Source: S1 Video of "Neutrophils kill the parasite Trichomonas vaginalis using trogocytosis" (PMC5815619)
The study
The authors mix neutrophils (PMNs) from human blood donors with the motile, flagellated parasite T. vaginalis (strain G3) in culture, and use flow cytometry and live imaging to test whether and how the neutrophils act on it.

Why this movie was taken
It is one of the basic 2D live recordings, with no inhibitor described. The parasite surface is labelled with biotin and streptavidin-Alexa 488 (green). Neutrophils are unlabelled and seen only in bright field (grey). Propidium iodide in the medium (red) stains nucleic acid in cells whose membrane has become permeable. About ten neutrophils per parasite, 10% human serum, 37 °C, spinning disc confocal. Parasites are about 10-15 µm across, neutrophils about 9 µm. Single panel; the operator moved x, y and focus by hand to follow parasites, so the field may jump. The printed clock runs from 0 to about 10 min 12 s. Scale bar 10 µm.

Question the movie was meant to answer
How do neutrophils and a live parasite interact over time, where does the green label go, and does any cell become red, and when?

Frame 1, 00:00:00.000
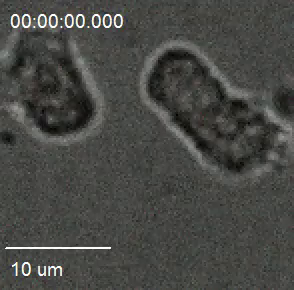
Human neutrophils are fast, crawling phagocytes. At rest they are round, but when activated they polarise: actin polymerisation pushes out a front while myosin contracts the rear, letting them migrate toward a target, grip it through opsonin and adhesion receptors, and then engulf it, release granule contents or cast out DNA traps. *T. vaginalis* is a difficult target, motile and as large as or larger than the neutrophil itself. Serum in the medium can supply complement and antibody to coat it. The surface biotin-streptavidin label will show where parasite membrane goes, and propidium iodide will report which cell, parasite or neutrophil, loses membrane integrity.

No parasite is recognisable yet: neither cell in view carries surface label, so both are most likely neutrophils. They are already polarised rather than resting. The more completely visible one is drawn out to roughly 15 µm, well beyond the 9 µm of a round neutrophil, with one smooth, blunt end and a more irregular, ruffled one, and its interior is granular. A notch along its side could be a contraction, or a second cell pressed against it. A single frame cannot show which way either is crawling. There is no clear propidium iodide staining, so their membranes appear intact.

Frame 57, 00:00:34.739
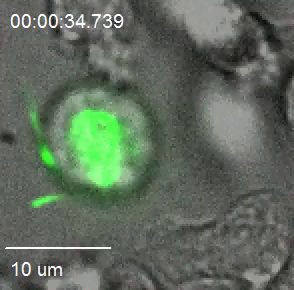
The first parasite comes into view because the operator moved the field, not because it swam in, and it is alive by the available test: no propidium iodide staining, so its membrane still excludes the dye. It is a rounded cell about 10 µm across, and two thin labelled processes beside it are most likely flagella, which carry the biotin label along their membrane and look broken where they beat or bend out of the optical section.

The label fills a central patch rather than outlining the cell. The likeliest reading is that the confocal slice grazes the parasite's top or bottom surface, though label already gathered or internalised would look similar.

Several neutrophils now surround it, one with an irregular end reaching or overlapping the parasite's edge; contact is plausible but unproven. None carries clear parasite label, so membrane transfer is not yet evident. Neutrophils met on the way were mostly elongated, several with ruffled ends, which supports widespread activation.

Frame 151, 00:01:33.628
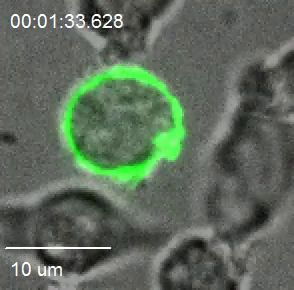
The parasite is still intact and keeps its labelled membrane on its own surface while neutrophils come and go beside it. A section through its middle now shows the label as a nearly continuous rim around an unlabelled, granular interior, so the earlier central patch was most likely a grazing slice, not internalised membrane.

One neutrophil lies against the rim from about 0:59 to 1:06, then leaves a gap by 1:17 and carries no visible label away, so a brief contact neither holds nor marks the prey.

The rim carries thicker knobs and folds, mostly on one side. The largest, a lobe about 3 µm long at 0:48-0:55, forms with no neutrophil on it, so these are probably the parasite's own structures, such as the flagellar bases or undulating membrane, rather than membrane being pulled off. Thin labelled processes beyond that side at 0:44 and 1:06 are most likely flagella. The changing outline fits a moving, turning cell, though focus shifts contribute.

In the last ten seconds or so, another neutrophil extends a narrow, ragged end about 3 µm, almost to the rim, a plausible speed for actin-driven protrusion, and a third lies close to the opposite side. Firm grip is unproven: the rim is not visibly deformed there, and no cell takes up propidium iodide.

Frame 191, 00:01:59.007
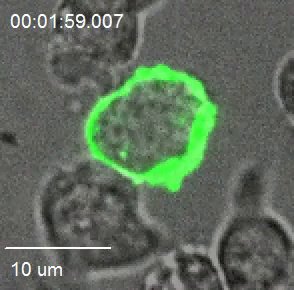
Two neutrophils now press their active ends against the parasite, and its outline begins to give way. The one that had reached toward the rim spreads a ragged, granular lobe along that side. The one opposite, smooth-edged until about 1:50, then ruffles toward the parasite and meets its rim by 1:55, probably through redirected actin polymerisation. The rim flattens on both of these sides, and the parasite goes from round to angular and shifts about 3 µm away from them, which suggests pushing or adhesion, though its own shape changes could contribute.

Its thickest labelled folds remain on the side free of neutrophils, supporting their origin in the parasite's own membrane. A labelled spot under 2 µm persists inside from about 1:50, perhaps endocytosed membrane or an infolding.

A third neutrophil ignores the parasite, crawling away at roughly 14 µm/min with a knob-like uropod trailing. No neutrophil clearly carries label, and no cell takes up propidium iodide.

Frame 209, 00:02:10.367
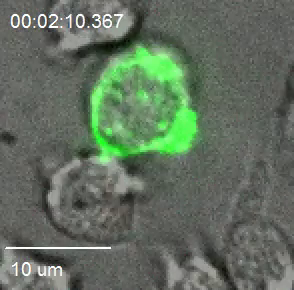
The neutrophil on one flank tightens its engagement with the parasite, drawing its tapered trailing body in while its ruffled front advances along the rim. By about 2:06 the labelled membrane there has turned from flat to slightly concave, so the neutrophil is probably pushing on it or gripping it.

By 2:10 a labelled nub about 1 µm wide overlaps this neutrophil's edge. It is the first candidate for parasite membrane being pulled or pinched at a contact, but it remains continuous with the rim, and a focus change just before could have exposed an existing fold. The apparent shrinkage and extra internal spots may share that cause.

The parasite is still active. Its thick folds reshape within about a second, and a thin labelled process roughly 4 µm long appears briefly near 2:04 on the same neutrophil-free side. This is probably a beating flagellum, which supports that side being the flagellar end. No clear propidium iodide staining appears, so neither partner shows membrane failure.

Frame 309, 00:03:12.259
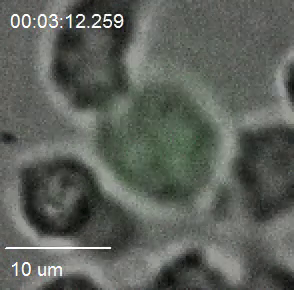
The neutrophils move from first contact to surrounding the parasite. A third one closes a gap of about 2 µm in some 11 seconds and by 2:52 reaches a pointed labelled fold on the previously unoccupied side. The neutrophil on the first flank keeps advancing, and the parasite shifts about 4 µm away from it, probably pushed, though its own motility could contribute. Between contacts the rim becomes polygonal and stays dented against one neutrophil, as expected of a flexible membrane under local pressure.

The apparent shrinkage and extra spots return at 2:30 and 3:02 but not in mid-cell sections between them, so focus explains most of both. At 3:02 a ring-like nub about 1 µm wide sits on the rim beside a neutrophil; it could be membrane being pinched or gripped, or just a fold. At 3:06-3:08 a labelled spot about 1 µm across lies at the edge of the upper neutrophil, separated from the rim by a gap of about 1 µm in this plane. It is the first candidate for a detached fragment, but a flagellum crossing the optical section would look the same.

The faint label at 3:12 is defocus rather than loss, and no propidium iodide uptake appears.

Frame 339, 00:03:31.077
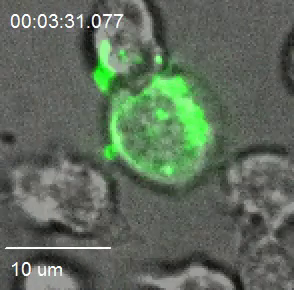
Parasite membrane now appears to be reaching a neutrophil, the strongest sign so far of trogocytosis, in which one cell bites pieces from another. A labelled spot at the upper neutrophil's edge near 3:19 becomes, by 3:22, a tongue running from the parasite's thick fold along its flank. By 3:31 a patch and strip together about 5 µm long line its opposite side, and spots under 1 µm lie within its outline. These could be torn or ingested fragments, but a focus change just before could have exposed flagella or folds above or below the neutrophil, so separation and uptake remain unproven.

At 3:26-3:27 a thin labelled bridge reaches a second neutrophil. At 3:29-3:30 its tip sits at that neutrophil's edge with a gap of roughly 1 µm to the rim; by 3:31, in a shifted plane, a nub about 1 µm wide stands on the rim instead. This could be a membrane tether giving way, or a flagellum passing through the section. A pointed fold also meets a third neutrophil.

The parasite's body stays closed and shows no propidium iodide uptake, so any membrane loss has not yet made it detectably permeable. Its smaller section and internal spots again accompany a focal shift.

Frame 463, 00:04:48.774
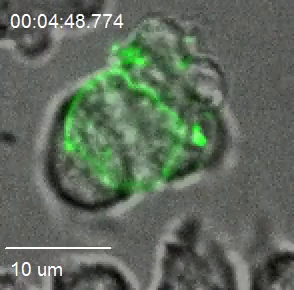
Three neutrophils now clamp the parasite, and the nearest thing yet to a complete bite occurs on its flank. There a neutrophil meets the thick fold; at 4:18 a labelled bulge about 2 µm wide rises from the rim into its edge, at 4:19 it is nearly pinched from the rim, and by 4:25 a labelled piece of similar size lies inside the neutrophil across a gap of roughly 1 µm. A piece persists there to 4:34. This order, bulge then neck then separate piece, fits trogocytosis, although focus shifts at 4:18 and 4:21 mean that the cut itself is not seen. The brighter piece beside the rim at 4:48 may be the same or another.

The upper neutrophil hollows the parasite's surface by 3:45. The branched strand crossing it at 4:01 and the straight one of roughly 6 µm at 4:10 look more like flagella or stretched membrane than ingested pieces, weakening the case for torn fragments at 3:31. At 4:38-4:40 another focal plane shows a labelled mass about 7-8 µm long over this neutrophil, probably gathered from such material.

The neutrophil on the opposite side meets the rim by 4:10 and overlaps the parasite by 4:48. The parasite keeps a closed outline about 10 µm across and shows no propidium iodide uptake, so it has survived any biting with its membrane still sealed.

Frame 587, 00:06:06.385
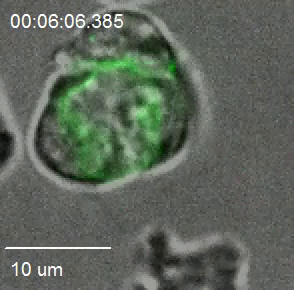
Three neutrophils have spread around the parasite, covering most of its sides. By 6:06 their bodies are flattened along it and almost meet in one compact outline, the arrangement expected if they share the attack on prey too large for one cell to swallow easily.

The parasite still holds out. At 5:03 and 5:27 its labelled membrane is a closed, smoothly rounded rim about 11-12 µm across, and no propidium iodide uptake appears. The narrower, patchy sections at 5:15 and 5:40 therefore reflect focus, not shrinkage. The rim is, however, less than half as bright as at 2:02, while material over the neutrophils stays bright. Label may be leaving the surface for these clumps, though bleaching could dim the rim too.

At 5:14 a labelled mass about 8 by 4 µm covers part of the upper neutrophil. At 5:40 a thick stalk and branching strands join such material to the parasite, so it may be flagella or stretched membrane. At 4:53 and 5:03 a strand runs across the upper neutrophil to the flank, so the piece at 4:48 may be its end, while the piece at 4:25-4:34 is less affected. At 5:14-5:15 small labelled spots also sit on the far side of the third neutrophil, several µm from the rim; these are plausible bitten fragments.

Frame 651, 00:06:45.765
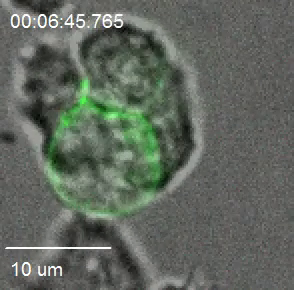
The attack group proves to be dynamic: neutrophils change position while the parasite stays sealed. By 6:45 the neutrophil that had spread down one side has drawn up beside the upper one in about 13 s, baring the lower flank. The parasite moves about 2.5 µm away from the upper neutrophil between 6:19 and 6:45, probably pushed, though its own motility could help. A fourth neutrophil approaches and meets its exposed far side, so recruitment continues and the near-enclosure at 6:06 was incomplete.

The upper neutrophil presses a broad contact, and labelled membrane thickens there. At 6:32 a short extension enters the cleft between two neutrophils; by 6:45 it is a bright spike about 2 µm long, continuous with a pointed rim. That suggests membrane under tension, perhaps a tether pulled by the moving neutrophil, though a flagellum could look alike. A small labelled spot persists between the upper and flank neutrophils, apparently off the rim, but could be a fragment or a process out of plane. No propidium iodide uptake appears.

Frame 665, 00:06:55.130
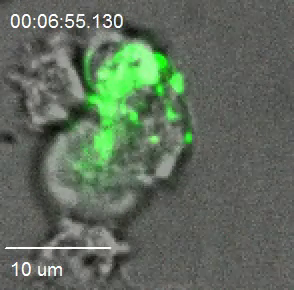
The neutrophils have probably been gathering parasite membrane out of the mid-cell plane, so the tidy rim at 6:45 understated the transfer. As focus moves, labelled material over the upper neutrophil appears within about 2 s, too fast for membrane to have been torn off in that time.

By 6:55 it forms a mass about 6-7 µm across, of the same order as those seen at 4:38 and 5:14, joined to the parasite by a neck 1-2 µm wide. It has therefore persisted for over two minutes without being cut free. This fits membrane being drawn into the neutrophil, as in trogocytosis, but a parasite lobe or bundled flagella over the neutrophil could look similar.

Two sets of spots are better candidates for bites. At 6:48-6:49 a single labelled spot about 1 µm across lies inside the neutrophil that had drawn up beside the upper one, about 3 µm from any other label and with no visible link. Other spots of about 1-1.5 µm or less lie within and along the flank neutrophil, some more than 2 µm outside the earlier rim. The biting itself is not seen.

The brief dimming near 6:52 is probably defocus. No propidium iodide uptake appears, so the parasite seems still sealed.

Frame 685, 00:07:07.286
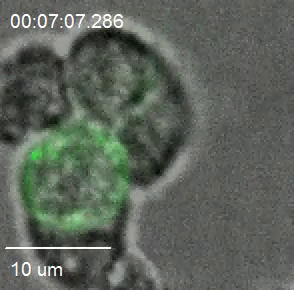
Two neutrophils now probably hold parasite material inside themselves. The clearer case is the one beside the upper neutrophil: the spot of about 1 µm seen in it at 6:48 is there again at 6:58, now more than 4 µm from any other label, as expected of a bitten and internalised fragment.

In the upper neutrophil, the focal sweep works like a rough optical section series: the mass seen at 6:55 continues into mid-cell planes, where it forms a folded patch within the neutrophil's outline. By 7:02 this patch is a partly hollow structure about 3-4 µm across, separated from the parasite's rim by granular cytoplasm. That fits membrane in a phagosome-like compartment, and makes flagella merely lying over the neutrophil less likely. However, label still bridges the two cells in planes at 6:59-7:00, so the piece may be drawn in but not yet cut free. A spot of about 1 µm lies within the flank neutrophil, about 2 µm from the rim, probably a smaller bite.

The parasite remains a closed cell about 11 µm across, flattened against the neutrophil on its far side at mid-depth. It shows no clear propidium iodide uptake, so it has apparently resealed or never been breached. The label fading from the neutrophils by 7:07 reflects focus, not digestion.

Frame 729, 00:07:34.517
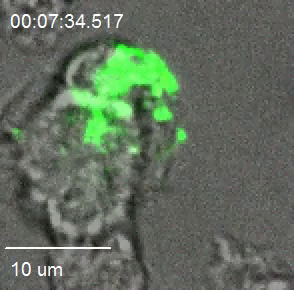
The neutrophils tighten their hold around a parasite that is still sealed, while the parasite material they have gathered persists outside the mid-cell plane. From 7:12 to 7:29 the parasite's rim stays closed, about 11 µm across, but flattens against the upper neutrophil. The flank neutrophil, ragged-edged at 7:21, spreads down one side and another lies along the opposite side, leaving little of the parasite free by 7:29.

In these planes the label in the upper neutrophil is only a spot or a streak of roughly 3-4 µm, lying close to its border with the flank neutrophil. This weakens my 7:07 phagosome reading: some material may be wedged between the two cells.

At 7:34 a focus change reveals a mass about 8 µm wide over the upper neutrophil, still joined to label over the parasite. It was probably drawn out gradually, perhaps by trogocytosis, but is not shown to be cut free. Spots of 1-2 µm along the flank neutrophil look more like separate bites. No clear propidium iodide uptake appears.

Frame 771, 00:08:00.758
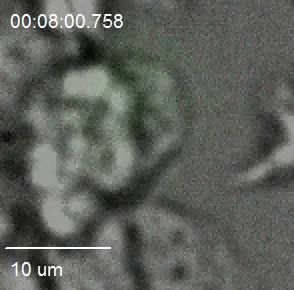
Neutrophils keep gathering around the parasite, and the flank neutrophil's hold spreads. From 7:40 its straight, thin margin reaches a neutrophil below, probably an actin-driven sheet that helps close the gap. Another neutrophil advances to meet that lower one by about 7:47, and by 8:00 one farther out points a tapered process toward the group.

The gathered parasite membrane stays in place from 7:34 to 7:43, spanning the upper neutrophil and still joined to label over the parasite. The largest flank spot at 7:34 is continuous with this mass by 7:40, so I was too quick to call it a separate bite. As focus shifts, the mass resolves into clumps at 7:47, with a row of spots about 1 µm across along the flank neutrophil. These could be ingested fragments or sections through connected strands. At 7:48-7:53 label also collects in a patch of a few µm where the parasite meets the lower neutrophil, a second site of gathering. The main mass is back in focus at 7:56, unchanged in extent.

By 8:00 both bright field and label are defocused, so the fading is not membrane loss or digestion. No clear propidium iodide uptake appears, though the blurred final view cannot test parasite integrity well.

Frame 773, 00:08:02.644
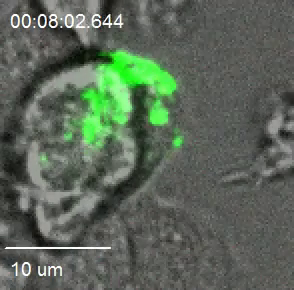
The parasite membrane that the neutrophils have gathered is still there, so the dimming at 8:00 was indeed defocus: nothing could be torn off or rebuilt on this scale in under 2 s. Labelled membrane forms a band about 7 µm long where the upper and flank neutrophils meet, continuous with a branched stalk and clumps over the rounded body that is probably the parasite. This unbroken link again fits membrane being drawn out and held, perhaps as an intermediate of trogocytosis, though a parasite lobe or bundled flagella remain possible.

Within the flank neutrophil, a piece just under 2 µm across tapers toward the band across a narrow gap, and a spot of about 1 µm sits farther out at its margin. The outer spot is the better candidate for a bitten fragment; the larger one may still be tethered.

No propidium iodide uptake appears now that focus is restored, so the parasite is probably still sealed, although this plane does not show its whole rim.

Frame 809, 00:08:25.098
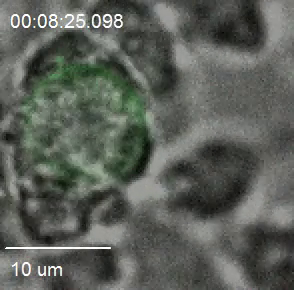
The parasite remains a large, apparently sealed cell while neutrophils keep arriving. In planes away from the gathered membrane, from 8:17 to 8:25, its body is still about 12 µm across and granular, with faint label around much of its edge and no clear propidium iodide uptake. Any biting has therefore not visibly shrunk or permeabilised it. The abrupt dimming after 8:06 is a focus change, not digestion or loss.

At 8:06 a spot of about 1 µm in the flank neutrophil has no visible link to the fading band, which favours a bitten fragment. Thin, flat neutrophil margins share the band's plane, so the gathered membrane probably lies near the coverslip, beneath the parasite; calling it "over" the upper neutrophil may have been wrong.

The outlying neutrophil draws in its elongated body and advances about 5 µm between 8:10 and 8:25, a normal crawling speed, pointing a narrow front within roughly 1 µm of the parasite. This suggests directed recruitment, but contact is not shown.

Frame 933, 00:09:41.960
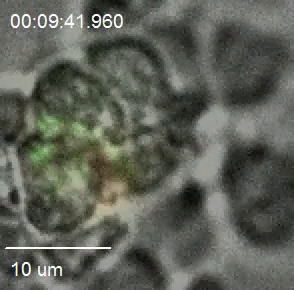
The parasite is probably dying: its membrane fails and propidium iodide reaches its nucleic acids. At 8:32-8:34 a focus shift still shows gathered label, a wedge of about 3-4 µm at the lower neutrophil and scattered spots above, yet until about 9:07 the parasite remains a PI-free body about 11-12 µm across, dented by neutrophils. A faint PI tint appears inside it at about 9:10-9:12, is clear by 9:15 and strongest near 9:22-9:25, as a spot of 2-3 µm, most likely the nucleus. Over the same seconds the round outline gives way to an angular, clumped patch of labelled membrane about 8-9 µm across, so permeability and collapse come together, roughly seven minutes after firm contact. That fits repeated bites finally outpacing membrane repair; granule contents or serum complement could also contribute. In other work, parasites survived about 7 minutes on average once trogocytosis began (PMC7536067).

The neutrophils then press into the vacated space: the squeezed upper one rounds out, and others crowd the flanks. By 9:41 the label lies in scattered clumps along and partly within their outlines, while PI signal spreads to the edge of the group and into a gap between cells. This is probably leaking parasite nucleic acid; a neutrophil DNA trap is less likely, since these generally take hours to form (PMC7536067). The neutrophil bodies remain largely PI-free, suggesting selective killing.

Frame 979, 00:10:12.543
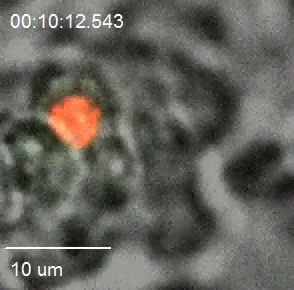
The parasite is now dead by the movie's own test: propidium iodide marks a compact mass just under 5 µm across, most likely its exposed nucleus with collapsed remains. The mass overlaps the upper neutrophil's lower part, beside its neighbours, so that cell may be engulfing it. It is already fully bright in a single defocused view at 9:58, faint again a second later, and bright once more from 10:04. A change of plane therefore explains these jumps, and the mass existed before 10:02. It sits outside the plane where the membrane clumps are sharp, where the same site shows only a weak PI glow.

The PI-stained zone seen in the gap at 9:41 lay about 6 µm from this mass and fades by 9:57, so glow from the mass alone does not explain it well; leaked nucleic acid or another piece of the remains is still possible.

The neutrophils regroup as the prey collapses. At 10:00 label lines or fills parts of the lower neutrophil and a small clump lies between it and the upper one; a gap opens between the lower and right-hand cells by 10:02. This fits membrane divided among several neutrophils, although the final fading is defocus.

A dying upper neutrophil could also supply the PI-stained nucleus, but the stain is a single wedge rather than lobes, and neighbouring neutrophils remain PI-free. Minutes of contact and apparent biting preceded permeability, supporting trogocytic killing without proving it.

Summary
Neutrophils attack as a group prey too large for one to swallow easily: they crawl in, adhere, deform it with actin-driven fronts and apparently pull at its membrane. The neutrophils were already polarised at 0:00, and a live, labelled *T. vaginalis* was in view by 0:34. One touched it briefly about 0:59-1:06 and left. Two pressed on it by 1:59, a third reached it by 2:52, and three nearly surrounded it by 6:06. Some later changed position while others arrived. From about 3:20, labelled tongues, strands and spots appeared at or within neutrophil outlines. At 4:18-4:25 a bulge of the rim became a separate piece inside the flank neutrophil, and at 6:48 and 6:58 an isolated spot lay inside another. From 4:38 on, a mass about 6-8 µm wide recurred over the upper neutrophil; where its link was visible, as at 6:55 and 7:34, it was still joined to the parasite. Many changes were focal, but the rim dimmed at least twofold by 5:25, through membrane removal, bleaching or both. The body stayed about 11-12 µm across and free of propidium iodide (PI) until about 9:07. PI appeared inside it at 9:10-9:15 as it collapsed; a compact PI mass just under 5 µm across was visible at 9:58 and from 10:04. Trogocytosis, with repeated bites eventually outpacing repair, is the likeliest explanation.

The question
The movie answers it largely. It clearly shows neutrophils contacting, denting and surrounding a live parasite (1:59-2:10, 6:06, 6:45). Parasite label goes from its surface to, and probably into, at least two neutrophils (4:18-4:34, 6:48-6:58); one sequence nearly shows a whole bite, but focus shifts hide the cut, and flagella or folds could mimic some pieces. A cell becomes PI-positive at about 9:10-9:15, most likely the parasite because the stain lies inside its collapsing outline; the bright mass at 9:58-10:12 supports death. Contact and apparent biting precede permeability by minutes. This matches other work, in which 3-6 neutrophils took 3-8 bites and the parasite survived about 7 minutes on average (PMC7536067). One followed parasite, no inhibitor and shifting focus cannot by themselves establish cause or exclude complement or granule toxicity.

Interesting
1. The parasite stays sealed for about seven minutes of firm contact, then becomes permeable and collapses within seconds. It may repair small wounds until a threshold is passed; strains that survive biting do reseal better (PMC12345268). The delay is fairly certain, the threshold a guess. Test: image parasite calcium and PI in fast 3D while counting bites, with membrane repair impaired.

2. Much gathered label stays joined to the parasite by necks or strands for minutes, probably near the coverslip, while only small pieces separate. Cutting, rather than gripping, may be the slow step. Confidence is low to moderate because flagella look similar. Test: mark flagella and neutrophil membrane separately, use light-sheet imaging, and perturb actin, myosin or dynamin.

3. Neutrophils continue arriving; one advances about 5 µm toward the parasite (8:10-8:25). Neutrophils are known to swarm single trichomonads, and the parasite makes the attractant leukotriene B4 (PMC7536067), but chance encounters are likely at this density, so confidence is low here. Test: track neutrophils at lower density around single parasites, with and without leukotriene B4 or complement C5a receptor blockade.

